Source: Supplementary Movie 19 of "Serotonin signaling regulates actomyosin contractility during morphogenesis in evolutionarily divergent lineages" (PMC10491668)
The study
The authors ask what serotonin and its receptors do in tissue movement and cell mechanics in early Drosophila and chick embryos. In chick they culture embryos during gastrulation with or without Ritanserin, a drug that blocks the serotonin receptors 5HT2A and 5HT2B.

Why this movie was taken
It is the motion analysis of brightfield time-lapse films of whole cultured chick embryos (collected at stage XI, 37 °C, 5x objective). Left: control embryo with the solvent DMSO. Right: embryo with 200 µM Ritanserin. No cells or fluorescent markers are shown. Local displacement between successive frames was measured by particle image velocimetry (PIV) and used to reconstruct trajectories; the coloured dots and short lines on black appear to be these computed tracks. The meaning of the colours is not stated; they probably only tell tracks apart. The printed clock (hr:min) runs from 00:06 to 14:54, about 6 min per frame. No scale bar or body axis is marked in the frames seen.

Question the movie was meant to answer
How does the tissue move over time in the control embryo and in the drug-treated embryo, and do the two differ?

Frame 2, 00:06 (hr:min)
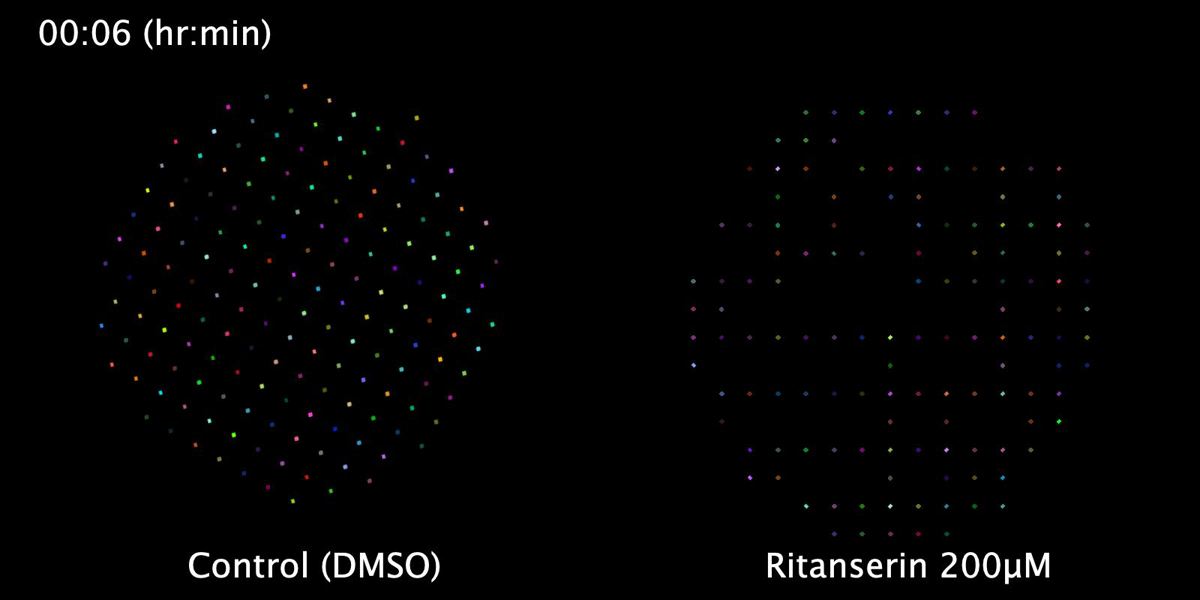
The chick embryo at stage XI is a flat disc of tens of thousands of cells on the yolk. Its central epiblast, a one-layer epithelium, will form the embryo, while the hypoblast forms beneath it and the extraembryonic area opaca surrounds it. From other work, mesendoderm precursors begin as a sickle at the posterior border between embryonic and extraembryonic tissue, well inside the disc's outer edge (PMC7511600). Their cells contract junctions with myosin II and exchange neighbours, converging toward the midline and extending it forward as the primitive streak. The rest of the epiblast is drawn into two mirror-image vortices, the "polonaise" movements, while edge cells crawl outward. The experiment asks whether this flow needs serotonin signalling: 5HT2 receptors couple to Gq and can feed into Rho and actomyosin, so blocking 5HT2A/2B with Ritanserin might weaken the forces, the direction of intercalation, or both.

At six minutes neither disc has travelled measurably: tissue positions are still points on a nearly regular lattice. The lattice covers almost the whole disc, about 3.5 mm across, so its outer rows follow area opaca and not epiblast of the embryo proper. Each point follows a patch of tissue, not a cell. The vacant sites in the treated embryo are tracking gaps, since its tissue is intact in the brightfield film. The drug's effect cannot be judged yet.

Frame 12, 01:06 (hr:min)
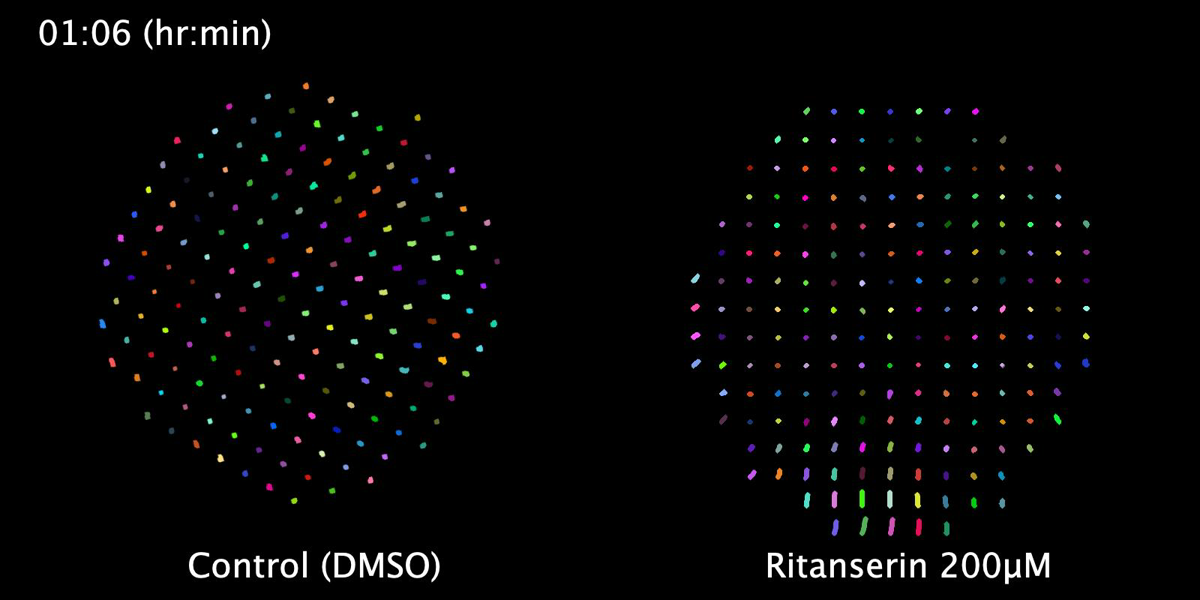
The treated embryo moves most in this first hour: one broad stretch of its outer edge pulls inward at roughly 100 µm per hour, and one neighbouring flank also shifts inward, more slowly. Ritanserin has therefore not immobilised the tissue. The outermost rows move first, trails there lengthen noticeably after 00:54, and tissue about a millimetre further in hardly moves yet, so the disc is being shortened from its rim. That rim is extraembryonic area opaca, whose edge cells are the only ones attached to the vitelline membrane and hold the disc under tension (PMC9490332). A poorly attached edge recoiling inward is thus the likeliest reading; streak formation would be expected to begin deeper, at the border of the embryonic epiblast. The near-parallel paths also show no midline convergence.

The control makes only short, slow displacements, somewhat larger and roughly aligned on one side, perhaps settling of the disc after mounting. Paired vortices are not visible in either embryo.

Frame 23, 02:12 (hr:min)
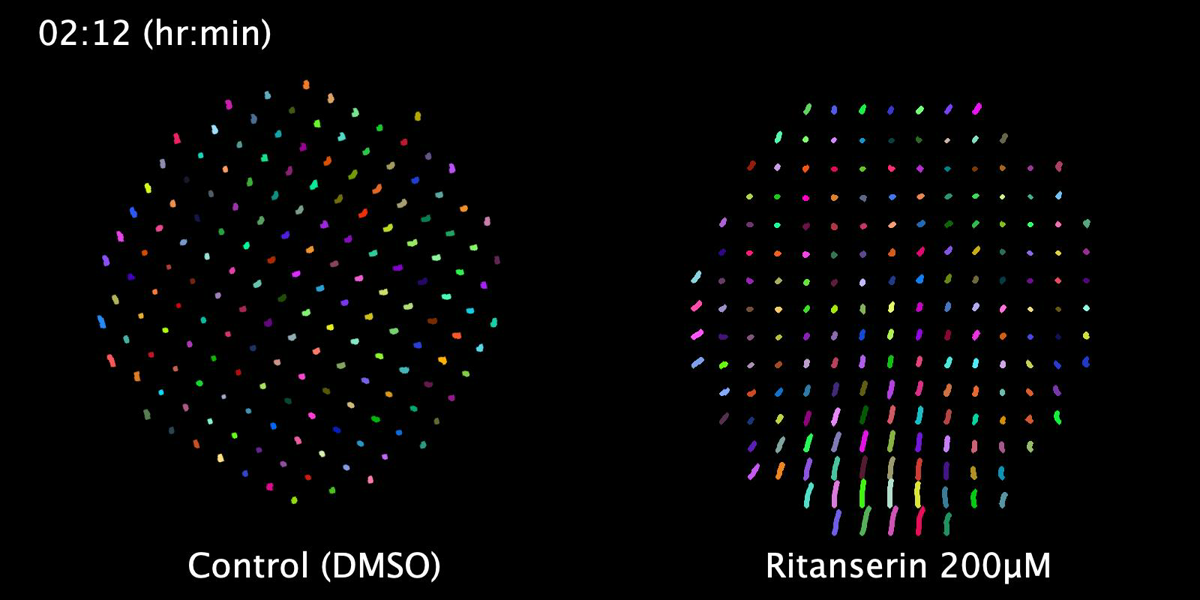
In the treated embryo the recoil of the outer edge is passing inward. The edge still moves in but has slowed to about 70 µm per hour, while tissue about a millimetre ahead, nearly still an hour ago, now moves at about 60, so a broad tongue reaches toward the slow centre. An outer rim that moves first and then carries the connected sheet behind it is what a released or retracting edge would produce; active extension starting at the embryonic border would be expected to lead from inside. The disc itself is smaller: in the brightfield film its area has fallen by about 5% since the start. Paths are nearly parallel and lean slightly the same way, with weak convergence at most and no paired vortices.

The early inward slide of one flank has slowed, while tissue at the opposite edge moves outward at nearly 30 µm per hour, perhaps by edge spreading or because the whole sheet is shifting that way.

The control hardly adds displacement. With one embryo per condition and unmatched developmental timing possible, its lag does not show that Ritanserin accelerates movement.

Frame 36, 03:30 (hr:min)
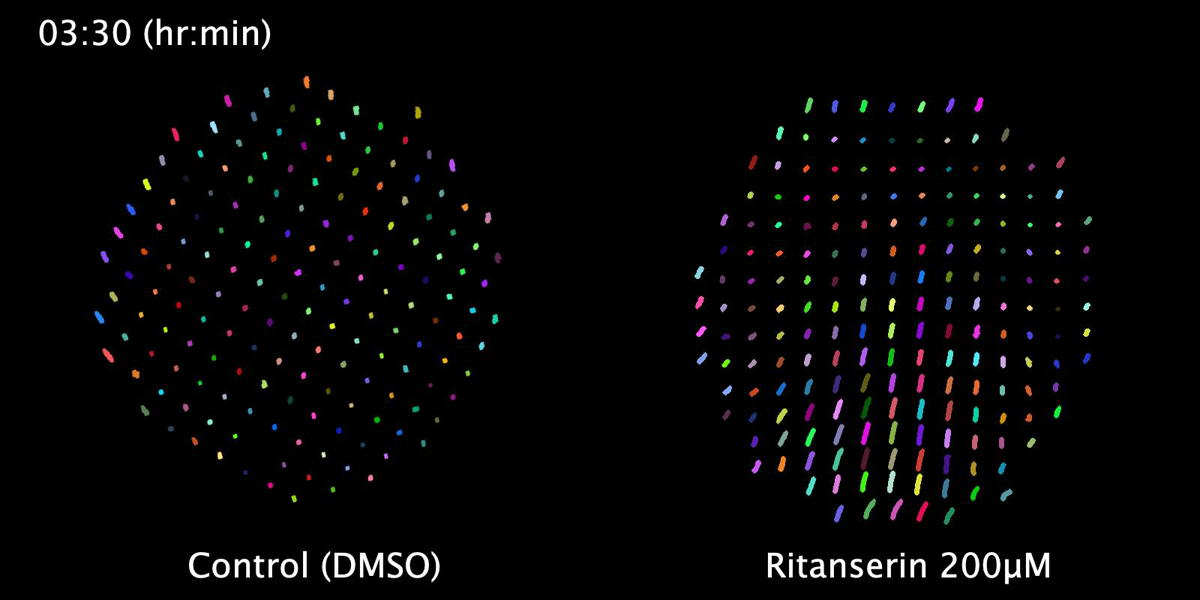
In the treated embryo the inward surge is now past its peak. Edge tissue slows to under 40 µm per hour and bends toward one flank; tissue further in also slows a little, to just under 50, but now outruns the edge. The pull is thus decaying from the rim inward, as expected when an initially strained edge has let go and the sheet behind it relaxes. Paths still lean the same way, so any convergence is one-sided, without paired vortices. Since about 02:30 each trail keeps only its last 2 h 24 min of travel, so trail length now lags behind changes in speed.

The opposite margin of the treated embryo creeps outward more clearly. The control margin also moves outward, most visibly along one broad side at 20-30 µm per hour, around a nearly still interior, consistent with edge cells crawling outward and pulling on the sheet. At this stage Ritanserin has not blocked outward movement of part of the margin. The control's aligned movement of the first hour has ceased and is leaving its trails, which makes settling more likely than the start of a flow.

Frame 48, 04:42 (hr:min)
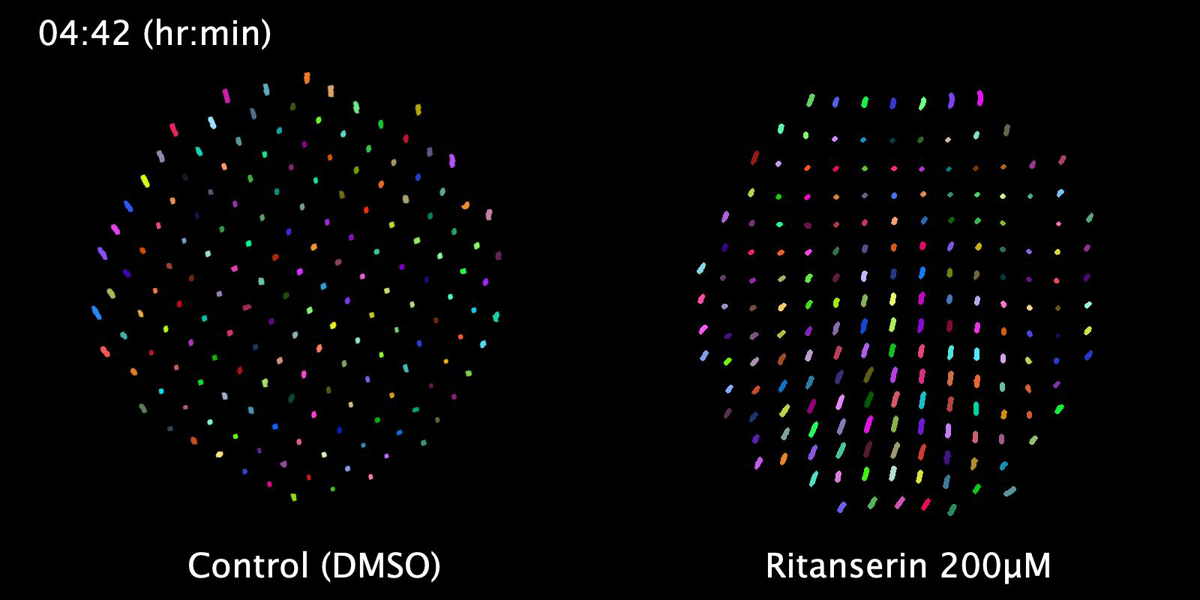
In the treated embryo the inward movement keeps losing speed. Trails shorten through the whole moving tongue, by about half at the retracting edge and by about a quarter deeper in, with no sudden stop. The tissue still creeps along the same axis, but no fast zone passes forward and nothing narrows into a band. Relaxation of a strained edge explains this fading best, since it began at the outer rim and has decayed ever since; weak intercalation that runs down, or resistance from the epiblast ahead, could add to it. Paths on one flank still slant toward the tongue's axis without a mirror-image counterpart, and no paired vortices have formed.

The treated embryo's opposite margin keeps moving outward, by nearly 30 µm per hour, so part of its edge can still spread. The control margin likewise advances outward along one broad side, while its interior shifts only slightly, partly perhaps by drift. With the control yet to show streak-like flow, the treated embryo's slowing cannot be assigned to Ritanserin.

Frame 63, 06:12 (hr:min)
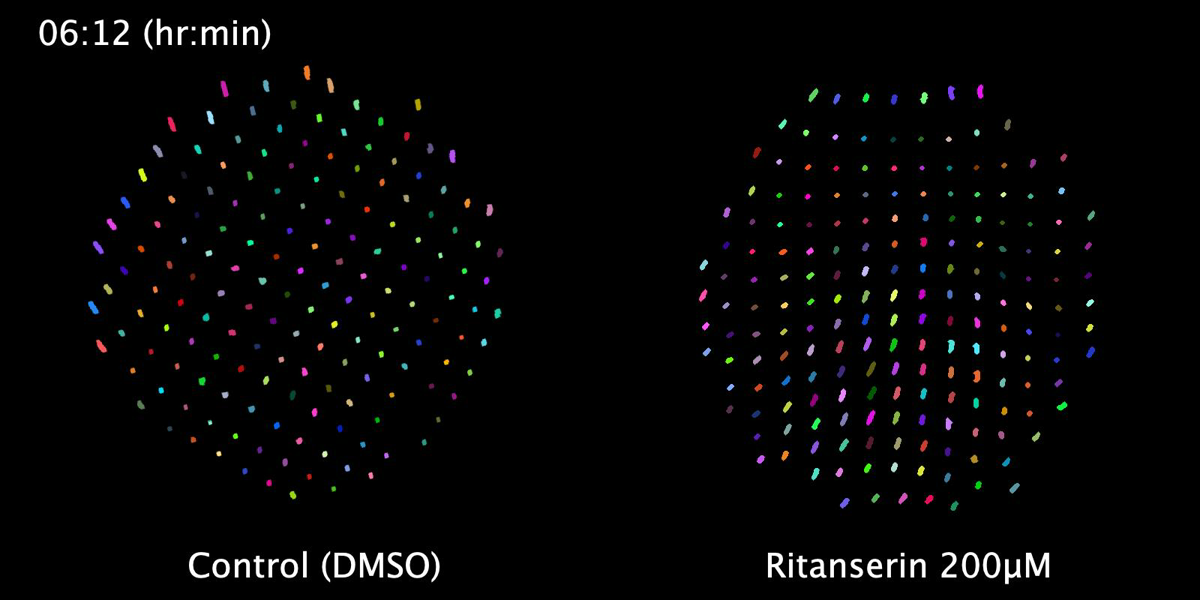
In the treated embryo the sheet is still slowing, so it has not reached a steady state. Along the former tongue, tissue creeps on in the same direction, but average speed has fallen by about a third deeper in and by about half at the retracted edge, which now moves more slowly than the tissue ahead of it. Residual relaxation, against epiblast that hardly yields, suits this decay better than a sustained rearrangement.

The lean looks little like convergence. One flank drifts toward the tongue's axis, the interior of the other hardly moves sideways, and its outer rim drifts the same way as the first flank, away from the axis. That narrows the axis only by about half a percent per hour and suggests a partly shared shift superimposed on the advance. The opposite margin continues outward, but more slowly.

The control margin keeps spreading along its broad side at a similar pace, as expected of edge crawling. Parts of the control interior show faint sideways displacement, too small to call the start of vortices; neither embryo yet shows clear streak extension.

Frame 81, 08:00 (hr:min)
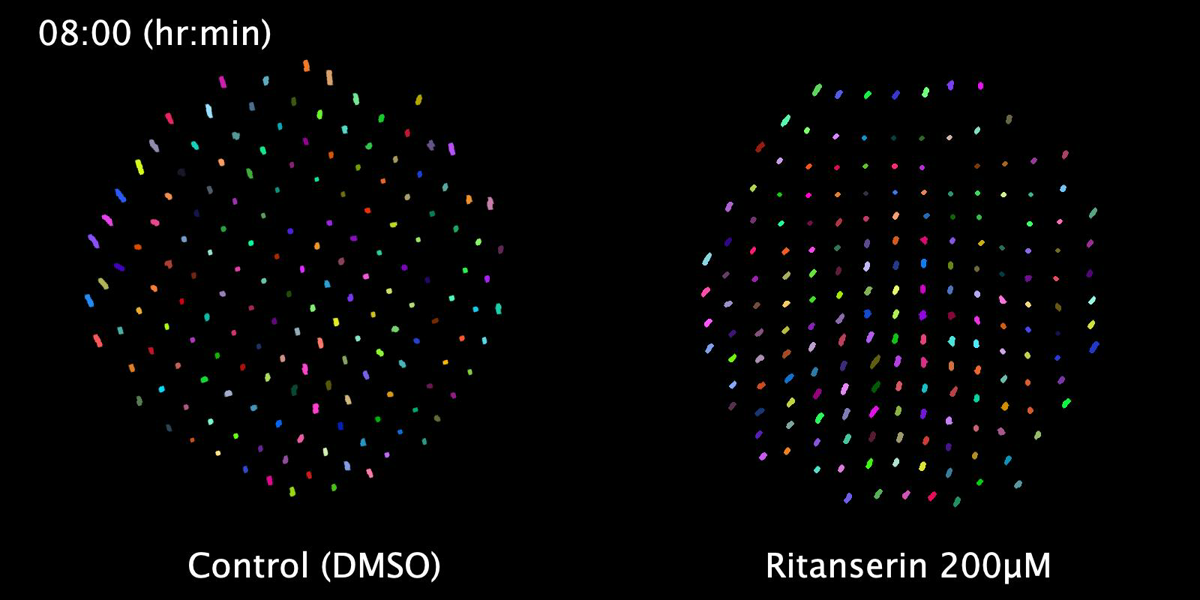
The control epiblast may be starting to move internally: late in this interval, tissue patches between its centre and the margin opposite the spreading side lengthen their trails slightly and point toward the centre. They lie well inside the disc's edge, near where the embryonic epiblast would meet extraembryonic tissue, which is where a streak should start. The advance, roughly 10-15 µm per hour, is tiny and touches only a few neighbouring patches, so it is at most a hint of early streak-like extension, without clear lateral convergence or paired vortices. The control margin keeps moving outward at nearly constant pace, as expected of sustained edge crawling.

The treated embryo keeps creeping along its axis, with trails in the tongue shortening further. This gradual decay suits relaxation, or intercalation that is not being reinforced, better than a strengthening streak. One flank still moves inward while the rim of the other moves outward, which again argues against convergence. Tissue beyond the centre stays almost still, so rigid drift alone cannot explain the shared shift, unless PIV under-tracks low-texture tissue. The opposite margin moves outward more slowly again. Ritanserin's effect remains unresolved.

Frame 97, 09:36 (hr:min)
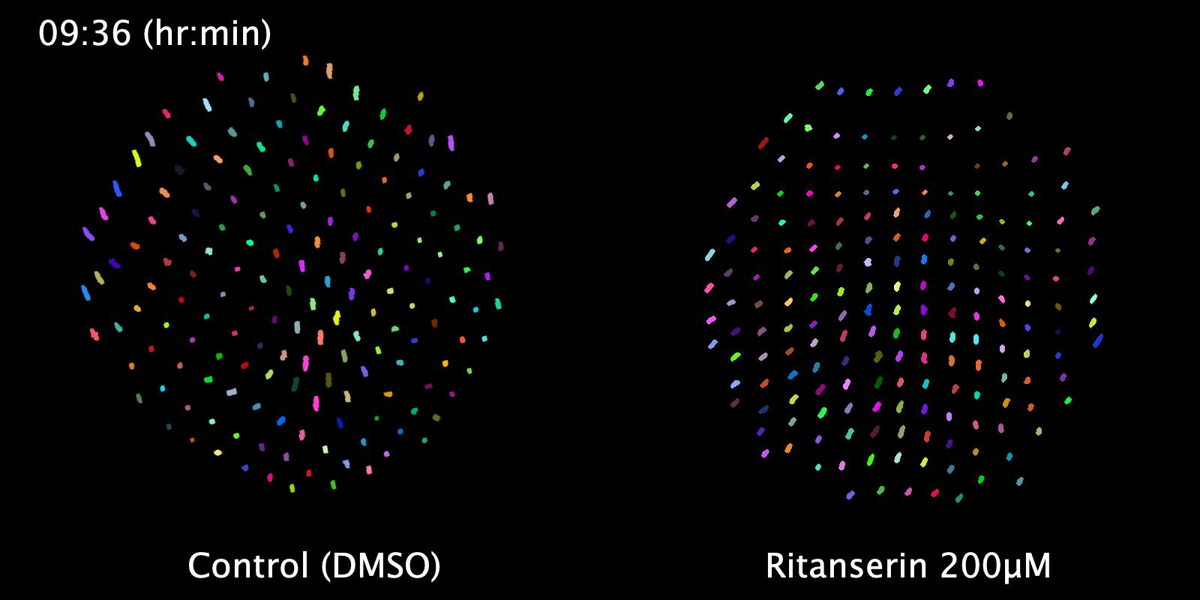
The control epiblast now begins convincing streak-like extension, strengthening the earlier hint. Tissue along a narrow axial band gradually lengthens its trails, first behind the centre and then, mainly after 09:06, through and just beyond it, all pointing away from the presumed posterior side; the band averages about 35 µm per hour over this interval. Behind the centre, a few patches on either flank creep toward it. Shortening across the axis while lengthening along it fits convergent extension, probably by myosin-driven intercalation, though individual cell exchanges cannot be seen. The control's leading margin still spreads outward and tissue just inside it increasingly follows. Return flow along the flanks, and hence closed vortices, is not yet clear.

The treated embryo keeps its slow, broad, nearly parallel creep, without comparable acceleration or two-sided convergence. Its opposite margin is also losing its outward movement, now around 10 µm per hour, and in the brightfield film the whole disc is slowly shrinking while the control's grows. Under Ritanserin, organised intercalation and edge spreading may thus both be impaired, or the embryo may simply be in poor condition; one embryo per condition and uncertain stage matching leave this provisional.

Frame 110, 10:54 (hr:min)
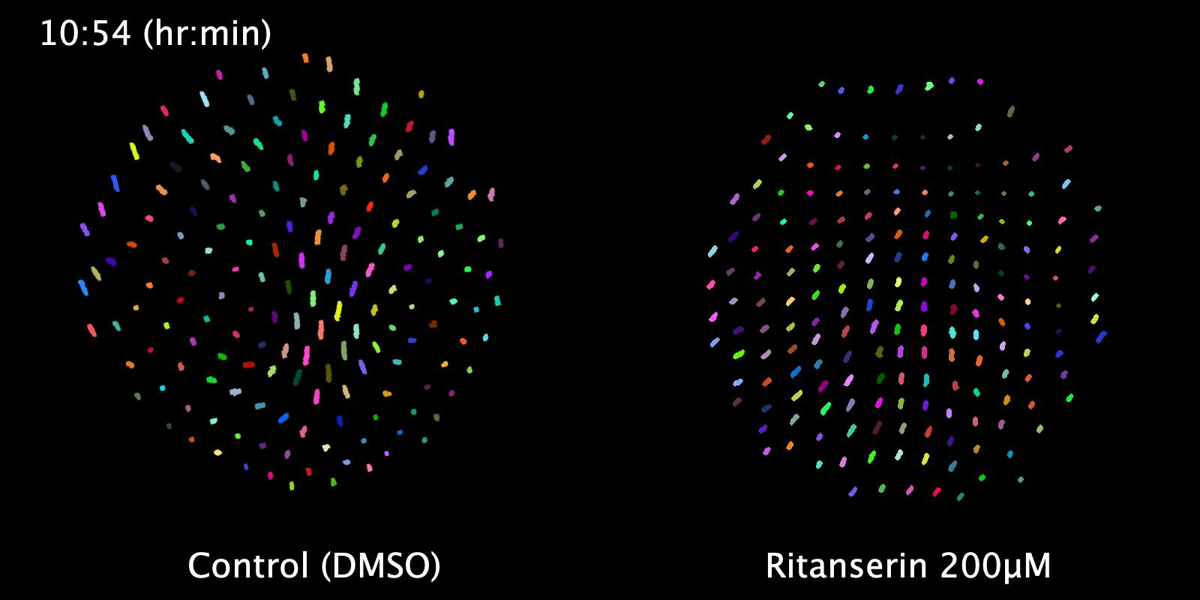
The control epiblast's convergent extension strengthens and reaches further forward. The axial band now moves at nearly 60 µm per hour, and the faster zone runs from behind the centre to well beyond it. Posterior patches on both flanks creep sideways or obliquely toward this band, while tissue ahead of it fans out to both sides. Posterior convergence with anterior divergence is the front half of a polonaise pattern: probably intercalating streak cells push forward and displace the epiblast ahead, while the outward-crawling margin pulls on it. PIV cannot separate push from pull. One flank may begin to slip backward, by only a few µm per hour, so the vortices remain open, and the posterior margin barely moves.

The treated embryo keeps nearly the same broad, slanted creep, with no narrow fast band, and its opposite margin has almost stopped spreading. The contrast is now sharper. It fits weakened or poorly oriented intercalation under 5HT2A/2B block, but tissue that has also lost edge spreading could be generally compromised, and a developmental delay in this single embryo would look similar.

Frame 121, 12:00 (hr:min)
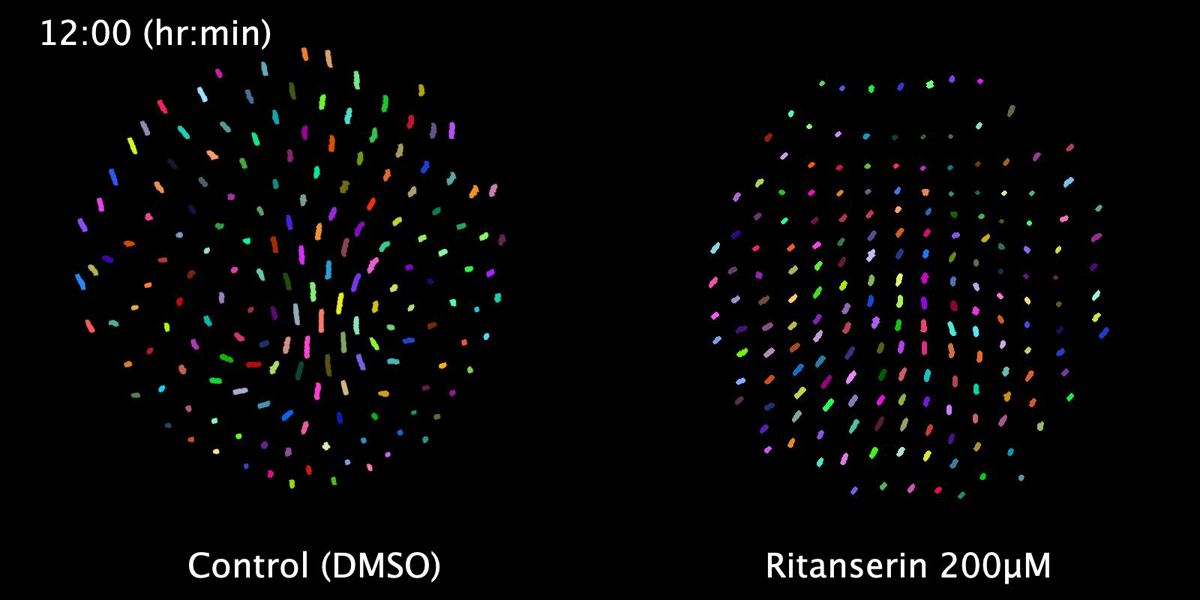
The control epiblast strengthens its convergent extension by drawing more tissue in from the sides. Beside the rear of the axial band, patches on both flanks run inward at a similar average of nearly 20 µm per hour, in longer and more nearly transverse trails on one of them. The band itself quickens to about 70, while tissue ahead keeps fanning outward. Lateral supply feeding axial advance at the same place fits sustained cell intercalation, probably driven by myosin II, better than margin pull alone, which would not obviously draw tissue inward behind the centre. On one flank, tissue beside the band now slips backward at about 15 µm per hour and then turns inward, so the return limb of a polonaise vortex is beginning there; the other flank shows almost none.

The treated embryo keeps its broad, slanted creep almost unchanged. Its opposite margin has practically stopped moving outward; one flank's rim drifts out while the other drifts in, a shared shift and not spreading. Its posterior half narrows across the axis by about 1% per hour, against about 3% in the control. Misdirected or weak intercalation under 5HT2A/2B block remains plausible, as do developmental delay and general damage.

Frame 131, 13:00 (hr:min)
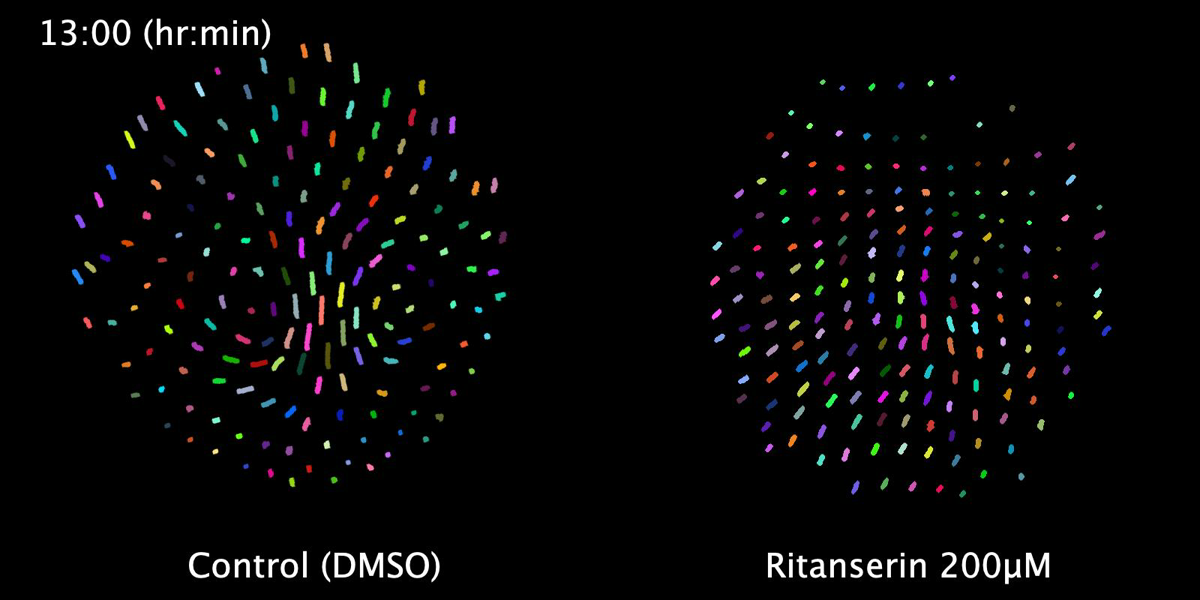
The control epiblast strengthens the rotation on its stronger flank. Patches beside the axial band slip backward as they move toward the midline, patches nearer the band run transversely at about 35 µm per hour, twice as fast as on the other side, and the innermost bend forward into it, so together the trails trace the rear of a polonaise vortex. The other flank also feeds the band from the side, but its backward movement is barely detectable, so paired vortices are still not closed. The axial band quickens to about 90 µm per hour and tissue ahead keeps fanning out. Intercalating streak cells are probably driving tissue forward while the connected, fluid-like epiblast circulates back to replace it.

The treated embryo picks up slightly after hours of decay: the edge that retracted early moves inward again, at roughly 30 µm per hour, and trails on one posterior flank lengthen. The paths stay broad and slanted, with no turning flow and no narrow band, and narrowing across the axis is still about a quarter of the control's. This could be a late, weak intercalation or renewed retraction of the edge; developmental delay also remains possible.

